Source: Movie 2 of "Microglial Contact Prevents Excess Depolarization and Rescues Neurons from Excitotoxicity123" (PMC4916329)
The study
The authors work in acute 250 µm coronal slices of primary somatosensory cortex from Iba1-eGFP mice aged 28–42 days. They patch a single layer 2/3 pyramidal neuron, drive it to fire repeatedly by injecting current at the soma, and use two-photon imaging to follow the neuron and nearby microglia while recording membrane potential.

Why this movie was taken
It allows two compartments of one stimulated neuron to be compared in the same field. Red is Alexa Fluor 594, loaded into the neuron through the patch pipette; green is eGFP in microglia. Labels in the opening frame mark the soma (upper left), a basal dendrite (top) and the axon (bottom). Trains of action potentials were evoked at 10 Hz, typically for 6 min; the exact duration for this cell is not stated. No drug is mentioned. Frames are x–y projections of image stacks, taken every 3 min for 60 min. The last frame is marked post-stim., 60 min; it is unclear whether the clock counts from stimulation. Scale bar 5 µm.

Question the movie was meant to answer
How do the axon, the basal dendrite and the microglial processes near each of them behave over time when the neuron is stimulated?

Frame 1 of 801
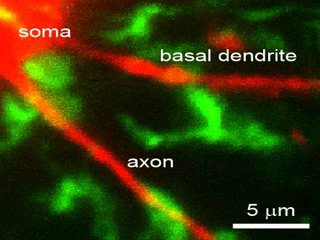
A layer 2/3 pyramidal neuron, filled with Alexa 594 through the patch pipette, shares this patch of cortex with eGFP-expressing microglia. Its soma sends out a basal dendrite, which collects synaptic input, and an axon. The roughly 16 µm of axon in view probably includes much of the initial segment, where densely packed sodium channels normally start each action potential. Repeated firing loads the axon with sodium and sends potassium out, and the pumps spend ATP restoring both gradients. In other work, microglia continually extend and retract fine processes, and steer them toward ATP and ADP through P2Y12 receptors (PMC6700820). The experiment asks whether hard firing draws processes to the axon and dendrite equally, and whether either compartment changes shape or microglial contact alters it.

For now the neuron looks healthy: the axon is slender and continuous, tapering away from the soma without swellings, and the dendrite is unbroken, stout along its first stretch and thinner beyond. Microglia are already close to both. Processes overlap the axon just below the soma and again farther along, and a thick branch meets the dendrite, sending a thin side arm into the space between the two. Because this is a projection, overlap may be crossing at different depths rather than touch. These early appositions are therefore the baseline, not evidence of attraction.

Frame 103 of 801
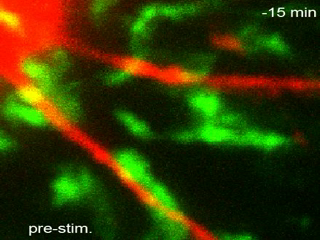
Microglia are already patrolling both compartments before any spike train. The clock runs from −18 to −15 min, marked pre-stim., so evoked firing cannot explain this movement. In one 3-min step, the process along the farther part of the axon advances about 3 µm toward the soma, ending in a swollen tip against the shaft. That is roughly 1 µm/min, within the range reported for surveying processes, which are driven by actin remodelling. The axon may serve as a guide, though one step cannot show this.

The dendrite gains an apposition too: a process above it now reaches and overlaps its shaft. Meanwhile the side arm in the space between has thinned so much that its end looks almost isolated, probably still joined by a thread too fine or too deep to resolve. Axon and dendrite keep their shape despite the closer company. Some signalling from slicing or patching could contribute, so later attraction must exceed this restless baseline.

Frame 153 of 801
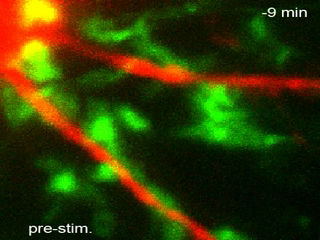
Microglia are still surveying, and the process on the axon now pauses, then branches. Its swollen tip first broadens against the shaft, overlapping it more. In the next 3 min it gives way to a bulb about 2.5 µm nearer the soma, on a thinner stalk that veers slightly off the axon, and a small lobe on the axon's opposite side. The process has probably forked around the shaft as actin built two new tips, though the lobe could be a separate process at another depth. Since the leading bulb partly leaves the shaft, the axon looks like a loose guide at most.

Contacts on the dendrite turn over too: the process crossing it near the soma withdraws and its arm now slants along the upper edge, while the thick branch below extends up to the shaft. Other processes gather over the soma's edge. Both neurites keep their shape, so passing microglial contact alone has no visible effect on them. Because all this precedes stimulation, brief wrapping of the axon cannot by itself be taken as a response to firing.

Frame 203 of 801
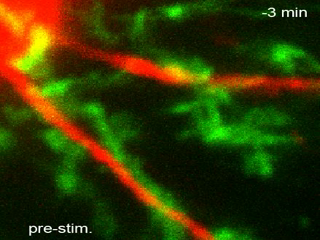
Microglia enter the last minutes of this baseline still exploring, with no net build-up on either compartment. On the axon, the leading bulb stretches into an arm bent toward the soma, then slims to a thin process with a small tip. It hardly advances, so its earlier run along the shaft was not sustained. Meanwhile the lobe on the axon's opposite side joins a curved process out there, then lets go as that process pulls back. It was therefore more likely a separate process than the fork I suggested. A fine strand from the dendrite side now ends in a brighter tip on the axon just below the soma.

At the dendrite, the upper process lifts off, then overlaps the shaft again within 3 min. The thick branch below spreads against the shaft, then thins into several finer arms, probably through local actin turnover. The near-isolated end of its side arm disappears, which fits retraction. Both neurites keep their shape, so sustained contact or thickening would be more telling after firing than a single touch.

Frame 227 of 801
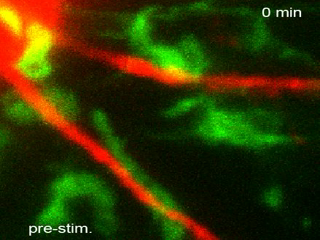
Microglia reach the end of baseline (0 min, still marked pre-stim.) by swapping contacts. At the dendrite, the thick branch below pulls back, opening a gap, while the process above swells into a broad, forked arm that overlaps the shaft at nearly the same place. This exchange within 3 min probably reflects independent extension and retraction in different arms, though a shared local cue at that spot is possible.

Across the axon from its long companion process, the lobe is gone and a thick arched process now bends toward the shaft but stops short. The companion itself stays alongside, slimmer and no closer to the soma, which supports the view that the lobe was a separate process. The bright tip just below the soma withdraws, leaving the dim, rounded patch that has sat against the axon there since the first image. That patch hardly moves while everything around it turns over, so it counts as standing background and not as a new contact.

Axon and dendrite keep their shape. Even large, thick processes can therefore appear within one step without evoked firing, which sets a demanding baseline for any later response.

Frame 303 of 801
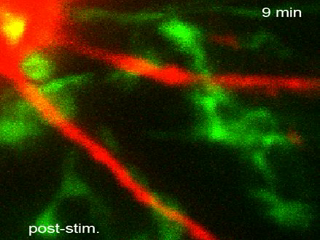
The neuron has now been driven to fire (3 and 6 min are marked stim., 9 min post-stim.), and its microglia have not yet converged on the axon. The long companion process has largely left the upper axon by 3 min, with some overlap remaining farther along. Across the shaft, the arch breaks into bulbs; one reaches the axon at 6 min, then shrinks to a thin point short of it by 9 min. A new fine arm lies beside the axon near the soma.

At the dendrite, the upper arm thins and splits while the branch below extends back to the shaft. By 9 min arms from both sides meet the same narrow stretch, as if bridging it. Firing may have released ATP that steers them, but another arm of the lower branch grows away from the dendrite, and baseline contacts were just as changeable.

Both neurites keep their shape, so neither several minutes of firing nor contact has visibly altered them. Any activity-driven attraction to the axon would have to build more slowly.

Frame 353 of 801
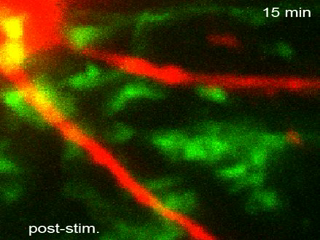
The axon begins to swell several minutes after firing ends, before microglia gather on it in force. Its apparent width is about 9% above baseline at 12 min and 17% at 15, after varying by only about 4% earlier, and the thin farther stretch brightens with dye. Stretches free of microglia widen as much, and the dendrite's thick first stretch does not, so overlap or a general gain in brightness is unlikely. Water following sodium and chloride loaded during firing could cause this, but nothing here reports ions. Swollen cells can release ATP through volume-regulated anion channels (PMC11177392), so swelling might itself create a cue for microglia.

Microglia are still turning over. At 12 min the bridge across the dendrite has already split, with the upper arm lifting off; by 15 min that arm is gone and the lower branch has pulled back, leaving a small fragment near the shaft. Signal just below the soma strengthens on the axon and separate-looking lobes fill the wedge between the neurites, but a mid-axon contact at 12 min is gone by 15 and the arch on the axon's other side fades. Coverage of the axon near the soma is no higher than it was at times before firing, so a shift from dendrite to axon is not yet established.

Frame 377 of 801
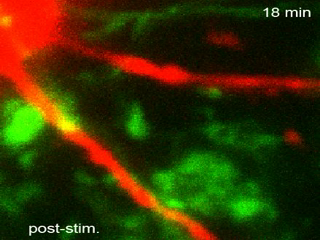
Microglial coverage of the first stretch of axon now rises above anything seen before firing, while the axon beneath keeps swelling. About 60% of the zone beside that stretch is covered, against at most 40% in baseline. A small outer lobe gives way to a bulb roughly 2.5 µm across, close to the shaft, and opposite it the strongest overlap moves about 2 µm farther from the soma, so microglia flank the axon there.

The axon is now roughly a quarter wider than baseline all along its inner two thirds, including stretches with no microglia near them, and its outline has become knobbly. The dendrite's first stretch keeps its calibre. Swelling is therefore a change in the axon itself, and here it precedes any large contact.

In the space between the neurites, the thick branch reorganises into a broad, lobed mesh nearer the axon, with a bright tip at the farther part of the shaft. The neurites hold position, so tissue drift does not explain this, though arms entering from another depth could contribute. The dendrite keeps only a faint remnant of its contact.

Swollen endings accompany ATP-directed extension in other work; a purinergic cue from the swelling axon is therefore plausible but untested here.

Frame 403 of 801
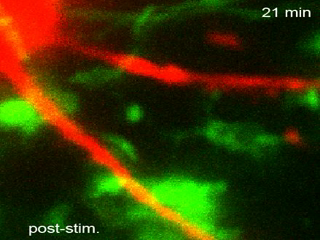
Microglia now concentrate on the farther stretch of the swollen axon, in the strongest accumulation there so far. Within 3 min the loose, lobed mesh beside the shaft gives way to a dense mass about 4 µm across, pressed along it, while a lobe meets the axon from the opposite side. Nearly the whole farther stretch is now flanked, against at most about 60% before firing. Neighbouring processes stay about as dim as before, so a general gain in signal is unlikely; the mesh has probably contracted toward the axon as cytoplasm flowed into a broad ending, though an arm may also have arrived from another depth.

Coverage still turns over: near the soma the large outer bulb holds on, but the strong overlap opposite it weakens, and a new small process lies alongside mid-axon. The dendrite loses its old remnant but gains slender contacts, so its contact has not simply dwindled.

The axon remains more than a fifth wider than baseline, continuous and without a break. Swelling was already present when this mass arrived, so the mass did not start it; a lasting signal from the swollen axon, perhaps ATP, could draw microglia there, but that is untested.

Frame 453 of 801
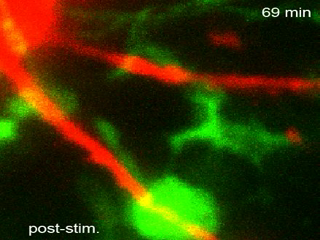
Microglia have turned the farther contact into one large, rounded ending, about 5 µm across, that now overlaps both sides of the axon. The dense mass rounds up by 24 min, and the lobe opposite disappears, either absorbed or withdrawn. The ball then keeps its place, unlike the passing baseline touches. A projection cannot prove it encloses the shaft. Actin reorganisation and inflow of cytoplasm could build such an ending, although a cell body from another depth is possible.

The axon outside the ball stays about a quarter wider than baseline and its outline is knobbly. Where it enters the ball it bends sharply sideways, and the stretch inside is dimmer and thinner than the swollen shaft leading up to it. The ending may be pushing, pulling or squeezing the axon there, or the axon may be dipping in depth.

Attraction is local: the large bulb near the soma leaves the axon and shrinks, while a fainter one touches there. At the dendrite, the lower branch sends a firm arm to the shaft and another toward the axon, so contact there is slender rather than bulbous.

The clock jumps from 24 to 69 min, past the stated 60 min end; it is probably a mislabelled 27.

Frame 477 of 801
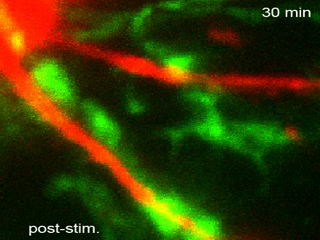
Microglia reshape their large ending on the farther axon into a sleeve-like contact and add bulbs along the shaft. The 5 µm ball slims within 3 min into an elongated band flanking the axon on both sides, still strongly overlapping it. Such rapid remodelling favours a swollen process over a cell body, though either could have shifted in depth. Actin rearrangement and cytoplasmic outflow probably spread or partly empty the ending while adhesion holds it to the shaft.

Nearer the soma, contacts on the outer side disappear, while two bulbs, each about 3 µm long, now line the inner side: one is new there, the other an enlargement of the faint mid-axon process. This fits a cue along the axon, perhaps ATP, without proving it.

The dendrite also gains a compact bulb, about 2 µm across, so bulbous endings are not exclusive to the axon. The axon remains continuous, its bend now gentler and without clear further swelling. The 30 min clock confirms that 69 meant 27.

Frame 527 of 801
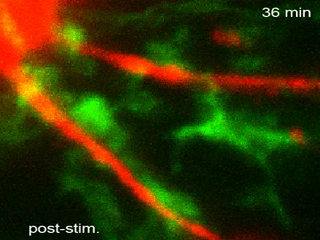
The axon shrinks back toward its resting calibre while microglia loosen their hold on its farther stretch. Its apparent width falls from nearly a quarter above baseline at 30 min to about 14% at 33 and 10% at 36. Recovery is uneven: the mid-axon is almost back to normal, whereas the first few micrometres stay about 15% wide. The axon may be shedding ions and water as its pumps catch up; whether microglial contact helps cannot be told from this sequence. A sideways bend at the farther ending at 33 min has eased by 36.

By 33 min the two-sided sleeve has lost most of its outer half, and by 36 min a slimmer, dimmer strip about 4 µm long remains along the inner side. Gradual withdrawal of cytoplasm from the ending is likely, although some may have shifted in depth.

Just below the soma, the stretch that stays swollen, the inner bulb shrinks as strong overlap appears on the shaft within 3 min and persists at 36 min. The mid-axon bulb first becomes lobed, then rounds up nearer the soma and slightly off the shaft.

The dendrite's compact bulb flattens and disperses, but another forms at its base, so activity near the soma is not confined to the axon.

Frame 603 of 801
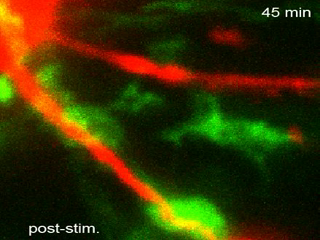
The axon swells a second time as microglia re-engage it, so the recovery at 36 min was a pause. Its width climbs from about 10% above baseline to 14% at 39 min, 19% at 42 and 23% at 45, most strongly near the soma. The dendrite's first stretch does not follow, which again points to a change in the axon itself.

On the farther stretch, the slim microglial strip thickens by 39 min and gains a small lobe across the shaft; it tightens into a two-sided bulb by 42 min and swells to about 5 µm along the axon by 45. A local cue probably persists there, perhaps ATP from the swelling axon, driving renewed actin growth and cytoplasmic inflow.

Inside the ending the axon bends again by 45 min, in a sharp sideways step with the shaft still continuous. It bent in the same way within the 24-min ball and straightened as that ending emptied, which makes reversible deflection by the microglia more plausible.

The mid-axon bulb settles onto the shaft by 42 min and still overlaps it, dimmer, at 45, while contact just below the soma weakens and a bright bulb appears beside it on the outer side. At the dendrite, the basal bulb vanishes by 39 min and the lower branch's arm lets go by 42, so contact now favours the axon clearly.

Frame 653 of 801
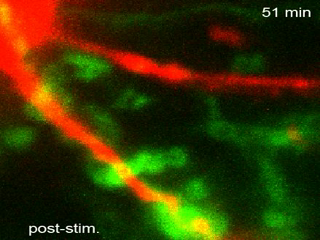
Microglia now hold the axon at two separate places, and the axon reaches its greatest swelling so far, nearly 30% wider than baseline. By 48 min the farther ending swells into a brighter ball about 5 µm across, while a small bulb reaches the axon's outer side a few micrometres closer to the soma. By 51 min that bulb has grown, a lobed arm roughly 3 µm long appears opposite it, and both meet in strong overlap across the shaft. The ball meanwhile dims and partly disperses, with a small bulb beside it. Cytoplasm may have moved between neighbouring endings, but an arm entering from another depth is also possible.

Inside the ball the axon stops looking like an even cable. At 48 min dye beyond the sharp bend gathers in a rounded bead a little over 1 µm across, and by 51 min only a dimmer, thin link joins this bead to the shaft. Beading with a narrowed link is what swelling, squeezing or early damage could produce, although a shaft turning in depth can look similar. A true break is not shown.

Close to the soma, contact also strengthens by 51 min. The dendrite's first stretch stays unswollen with little overlap: the lower branch thins and sends an arm away, and a new bulb lies just short of the dendrite's base.

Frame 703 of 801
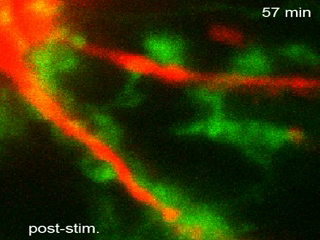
The axon loses most of its dye signal beyond the farther microglial ending, while microglia give up one of their two holds and redistribute the other. The bead that was bright at 51 min is dim and blurred at 54; by 57 the bright shaft stops at a rounded tip about 1 µm across, with only faint patches beyond. The sideways bend has not simply straightened, because the part beyond it is no longer clearly visible. The axon may have moved out of the imaged depth, been squeezed so that little dye passes, or begun to fragment; the projection cannot separate these. Nearer the soma it narrows somewhat, to about a fifth above baseline.

The lobed arm crossing mid-axon is gone by 54 min and its outer partner has shrunk to a small bulb beside the shaft. The farther ball persists at 54, then spreads by 57 into a dimmer band at least 6 µm long along the inner side. Because the microglial signal is fading as the dye disappears, microglia are not simply hiding the axon.

Near the soma, microglial signal spreads along the axon and over the soma's edge. At the dendrite, the lower branch firms its arm toward the shaft by 54 min and a bulb nearly 3 µm across settles above by 57. The preference for the axon has therefore narrowed, though the dendrite stays continuous and unswollen.

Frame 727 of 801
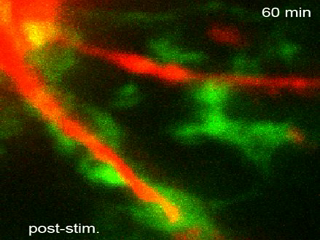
The axon ends the hour swollen and with its visible shaft interrupted, while microglia still hold it. It is about a third wider than baseline all along the inner two thirds, the widest in the movie. Within the farther ending the bright shaft stops bluntly, and only a faint, offset segment lies beyond. Constriction, fragmentation or a turn in depth could each explain the gap; one more projection cannot decide. The dendrite's thick first stretch has not widened, and its thinner part has only dimmed slightly, so the swelling belongs to the axon.

The farther microglial ending shifts from a mainly one-sided band back to flanking both sides of the shaft near its blunt end, a third return to this sleeve-like form that fits a place repeatedly re-engaged rather than passed at random. The small bulb on the outer mid-axon grows to about 3 µm and presses against the shaft, probably through actin growth and cytoplasmic inflow.

At the dendrite, the upper bulb flattens and fades as the lower branch's arm thickens and ends in a 2–3 µm bulb at the shaft, so swollen endings form there too. Overall, swelling and larger, recurring two-sided contacts distinguish the axon after firing. A purinergic cue remains a guess, and one cell without an unstimulated control cannot prove that firing caused either.

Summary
Microglia survey neurons with processes that extend, swell and retract through actin remodelling. In other work, ATP or ADP steers these processes through P2Y12 (PMC6700820). Before firing (−18 to 0 min), they touched and left both neurites, and neither neurite changed calibre. During firing (3–6 min marked stim.) neither the axon nor its microglial coverage clearly changed. The axon then swelled: its apparent width was about 9% above baseline at 12 min, 17% at 15 and 27% at 18, including where no microglia lay near. Coverage of the axon near the soma exceeded baseline at 18 min, and at 21 min a dense mass about 4 µm across pressed against its farther part. That ending became a 5 µm ball at 24, a sleeve at 30 and a strip at 36, as the axon narrowed to about 10% above baseline. Both then grew again: a ball at 48, a second hold at 51, and an axon nearly 30% wide at 48–51 and a third wider at 60. Inside the ending the axon bent, formed a bead and, from 54 min, lost most of its dye signal beyond. The dendrite exchanged contacts, including late bulbs, without swelling.

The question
Largely answered for this cell. After firing the axon swelled, partly recovered and swelled again, while the dendrite's thick first stretch stayed within about 5% of its starting width. Microglia near the axon built large, two-sided contacts, repeatedly lost and re-formed at one site (frames 403–477, 603–653, 727); nearly all of the farther stretch was flanked at 21–30 min, against at most about 60% before firing. Along the dendrite's first stretch, coverage reached nearly 40% before firing but stayed below about 20% from 15 min on. Swelling was visible before the first large contact, so that contact did not start it. Movie 1, another stimulated axon, shows the same order: the axon widens, then a large microglial contact forms and dye disappears beneath it. Overlap in projection cannot prove wrapping. With one cell here, no unstimulated control and no voltage trace, the movie cannot establish that firing caused these changes or what contact does for the neuron.

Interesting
1. Swelling precedes microglial accumulation, and over the hour coverage of the farther axon follows axon width best with a delay of about 3 min. Water entering after sodium and chloride loading could release ATP through volume-regulated anion channels (PMC11177392) and attract processes. Confidence is high for the swelling, low for the cause; dye brightness limits exact widths. Test: measure calibre in single optical planes, with and without firing, and block these channels or P2Y12.

2. The axon's visible shaft is interrupted within the farther ending. It bends and beads at 48–51 min, dims beyond the bead at 54, and at 60 stops bluntly with only a faint, offset segment beyond. It may turn in depth, be constricted or be breaking. Microglial masking is unlikely, since the ending was fading as the dye vanished. Confidence is high for the interruption and low for its cause. Test: three-dimensional reconstruction, dye recovery after bleaching, then electron microscopy.

3. The axon narrows while its first large ending empties (30–36 min), then both grow again. Contact might help the axon recover, or the ending might simply follow the strength of an axonal signal. Confidence is moderate for the recurrence and low for any benefit. Test: image an ATP sensor, axon volume and membrane potential together, with microglia removed or P2Y12 blocked, in stimulated and silent neurons.

